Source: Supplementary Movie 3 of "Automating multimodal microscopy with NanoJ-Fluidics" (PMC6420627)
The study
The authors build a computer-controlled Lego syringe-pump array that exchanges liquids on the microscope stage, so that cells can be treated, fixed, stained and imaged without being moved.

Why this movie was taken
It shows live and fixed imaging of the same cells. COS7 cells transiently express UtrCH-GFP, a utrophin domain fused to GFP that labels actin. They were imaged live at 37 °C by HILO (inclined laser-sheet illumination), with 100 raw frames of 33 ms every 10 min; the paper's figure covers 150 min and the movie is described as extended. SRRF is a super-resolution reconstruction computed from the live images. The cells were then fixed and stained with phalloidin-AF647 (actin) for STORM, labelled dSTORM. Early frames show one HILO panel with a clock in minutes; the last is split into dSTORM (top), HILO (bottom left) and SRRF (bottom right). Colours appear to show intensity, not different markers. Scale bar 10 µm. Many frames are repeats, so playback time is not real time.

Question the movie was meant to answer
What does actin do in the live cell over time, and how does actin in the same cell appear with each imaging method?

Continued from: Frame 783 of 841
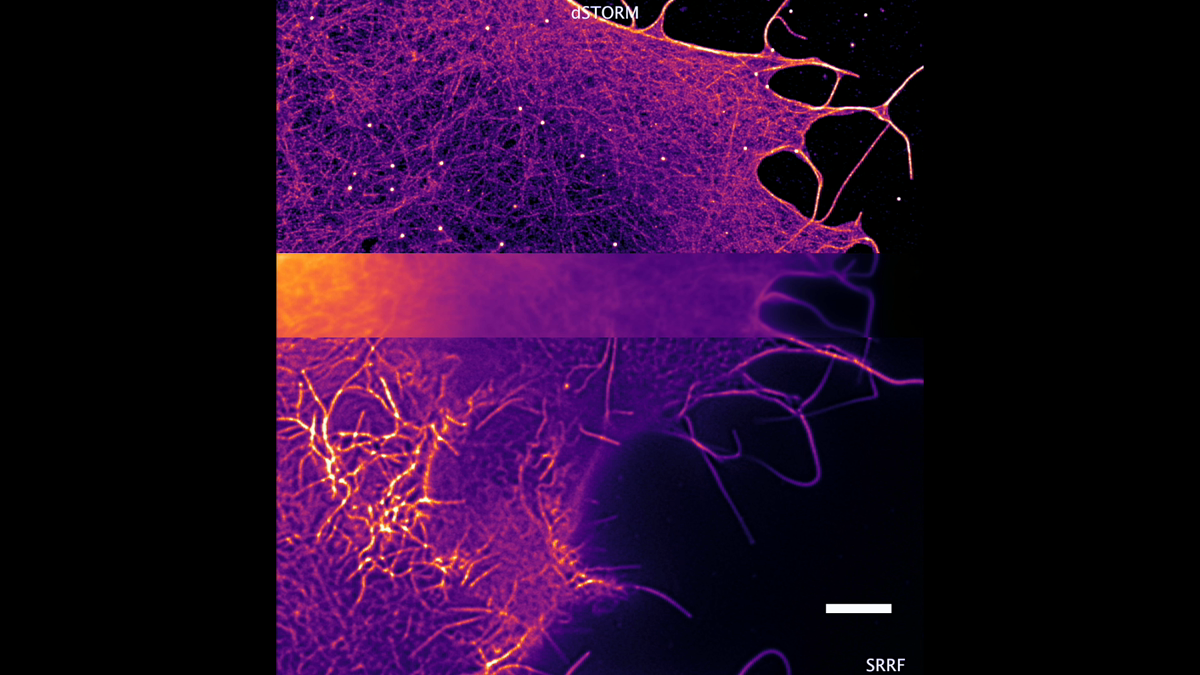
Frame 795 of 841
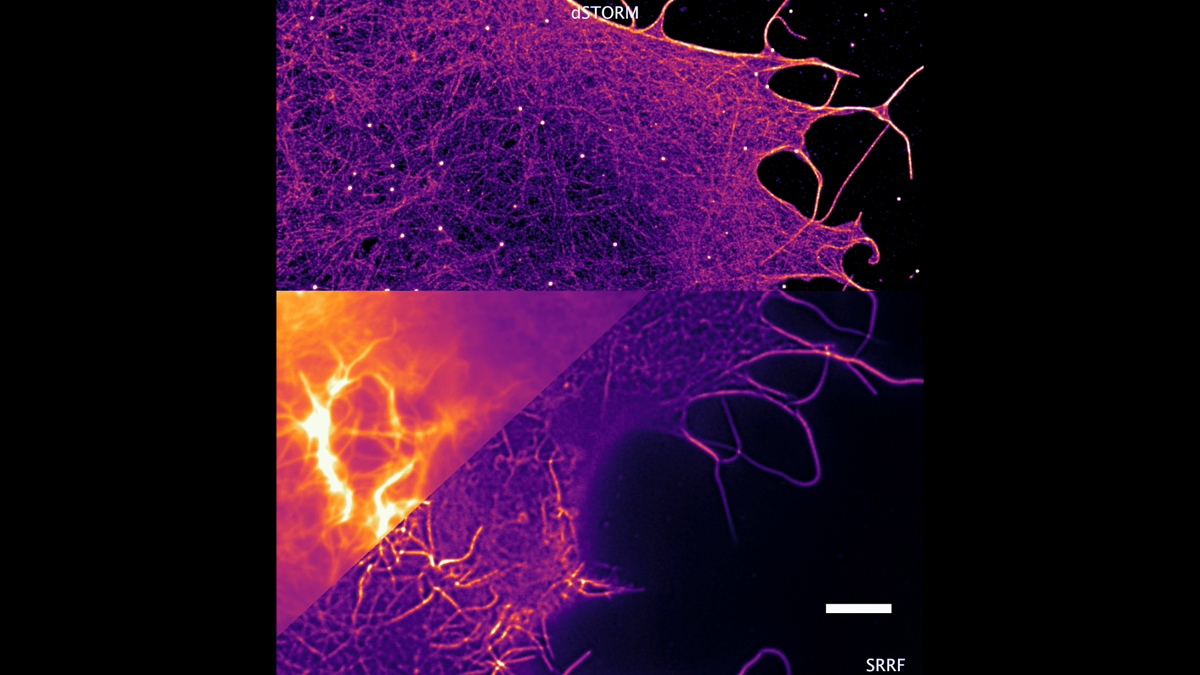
The cell is consolidating its scaffold while taking down actin around the bay. The clock is still hidden, but the live states resemble about 110, 120 and 130 min. Between the last two, both seen in HILO, the trunk thickens into a continuous bar, a second limb below it strengthens, and a loose oblique bundle bends into a closed arch. This fits crosslinking and perhaps myosin pulling strands together, although local assembly could add actin too.

Lower down, short bundles gather into a star with long curved arms, and the bundle lining the edge breaks up into smaller stars. Stars here can therefore form out of a linear bundle, as if tension had been released.

Beside the bay, the straight bundle entering the sheet loses its branches, then becomes faint and beaded, suggesting piecemeal disassembly. The nearby process shortens by about 5 µm, then by nearly 3 µm more, so its retraction is fastest at first but continues. Within the outer loop, a hooked process becomes a straight crossing strut, probably by reattaching under tension.

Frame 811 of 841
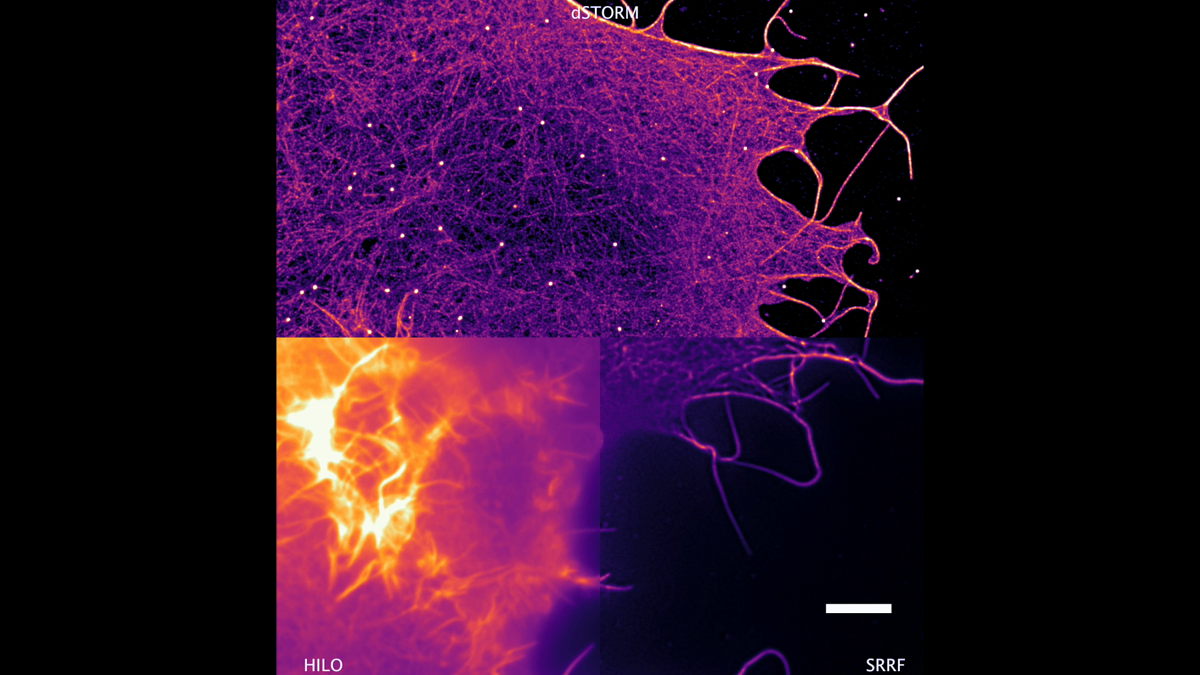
The cell now draws its scaffold into a tighter, star-like form. The clock is hidden, but the live states resemble about 130, 140 and 150 min. The arch that had just closed reopens within one time point, so it was a passing arrangement rather than the consolidation I suggested. Meanwhile, the node above the trunk is replaced by a straight bundle splitting into the fork, as if load had shifted onto that axis, although new bundling could also build it. The trunk then gathers into a spiky mass while the second focus spreads tapered bundles outward, and the small satellite star fades. Myosin pulling on crosslinked filaments could drive this, but so could Arp2/3-driven assembly, since no motor or nucleator is labelled.

One fork arm meets a phalloidin bundle almost end to end, further supporting survival of that link into fixation.

In the outer web, a small loop loses its curved side in the last step, leaving a straighter strut and a free spike, consistent with detachment and recoil.

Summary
COS7 actin forms a thin cortical meshwork, margin bundles that bow inward between anchored points, and a tangle of bundles that the cell keeps rebuilding. UtrCH-GFP reports F-actin density, blurred by free probe and cell thickness.

At 10–40 min, foci in the tangle changed within about one 10-minute step; from 50 min one flank focus held its place and became part of the scaffold. Between 40 and 70 min the cable beside the bay frayed and an arch enlarged inside the opposite margin. From 70 to 110 min, thin bundles gathered into nodes and a cage-like scaffold. By 130–150 min this had become a thick bar and then a spiky mass, and at 140 min a fork linked it to the inner sheet, while bundles around the bay broke into short pieces. Myosin pulling, crosslinking and new assembly could all contribute. The edges moved too: the distal margin crept out by about 5 µm, the small bay opened into the wider gap, and the sheet below it filled an inlet by about 120 min, then partly withdrew. Some outer processes held their courses while others grew, joined or shortened. Inner-sheet UtrCH signal rose from about 60 min, with a dip at 120. In the fixed cell, many loops and the scaffold's main bundles survived.

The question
The movie answers this partly. It clearly shows actin rearranging within 10 minutes inside a cell that stays broadly anchored (HILO, frames 1–121; SRRF, 163–207 and 609–697). It cannot show what drives this, because myosin, adhesions and filament turnover are unlabelled and only one cell is shown.

The comparison of methods is clearer (frames 207, 309–553, 811). HILO shows overall distribution but merges bundles into bright masses. SRRF separates live bundles, although some of its fine mesh may be reconstruction texture. Phalloidin dSTORM shows long crossing cortical filaments and sharp, spiky edges. The fixed comparison also differs in probe and time, so not every mismatch is due to resolution.

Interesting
First, star-like foci form, dissolve or mature next to a comparatively steady cortex (frames 1, 163, 649, 811). They could be contractile asters, Arp2/3-built stars or dorsal folds; in HeLa cells such stars depend mainly on Arp2/3 rather than myosin [PMC5316839]. I am confident of the turnover, not of the identity. Imaging with labelled myosin II and Arp2/3, inhibiting each, and 3D imaging would separate these.

Second, outer processes join into loops, straighten into struts and detach (frames 91, 741–811). One beside the bay grew about 8 µm by 60 min, held to about 90, then lost about 12 µm by 140, so some are probably filopodia rather than passive retraction fibres. Confidence is moderate, since 10-minute gaps hide the steps. Imaging every few seconds with a membrane marker, myosin X and paxillin would show tip growth, fusion and adhesion.

Third, UtrCH signal rises strongly in the inner sheet, yet phalloidin shows only a loose cortex there (frames 121, 439). Outer-sheet signal tends to change the opposite way at each step, so the cell may thicken inside while it thins outside, or focus or illumination may shift. The mismatch is clear but its cause is uncertain. A cytosolic volume marker, z-stacks, and controls with less light or another actin probe would test this.

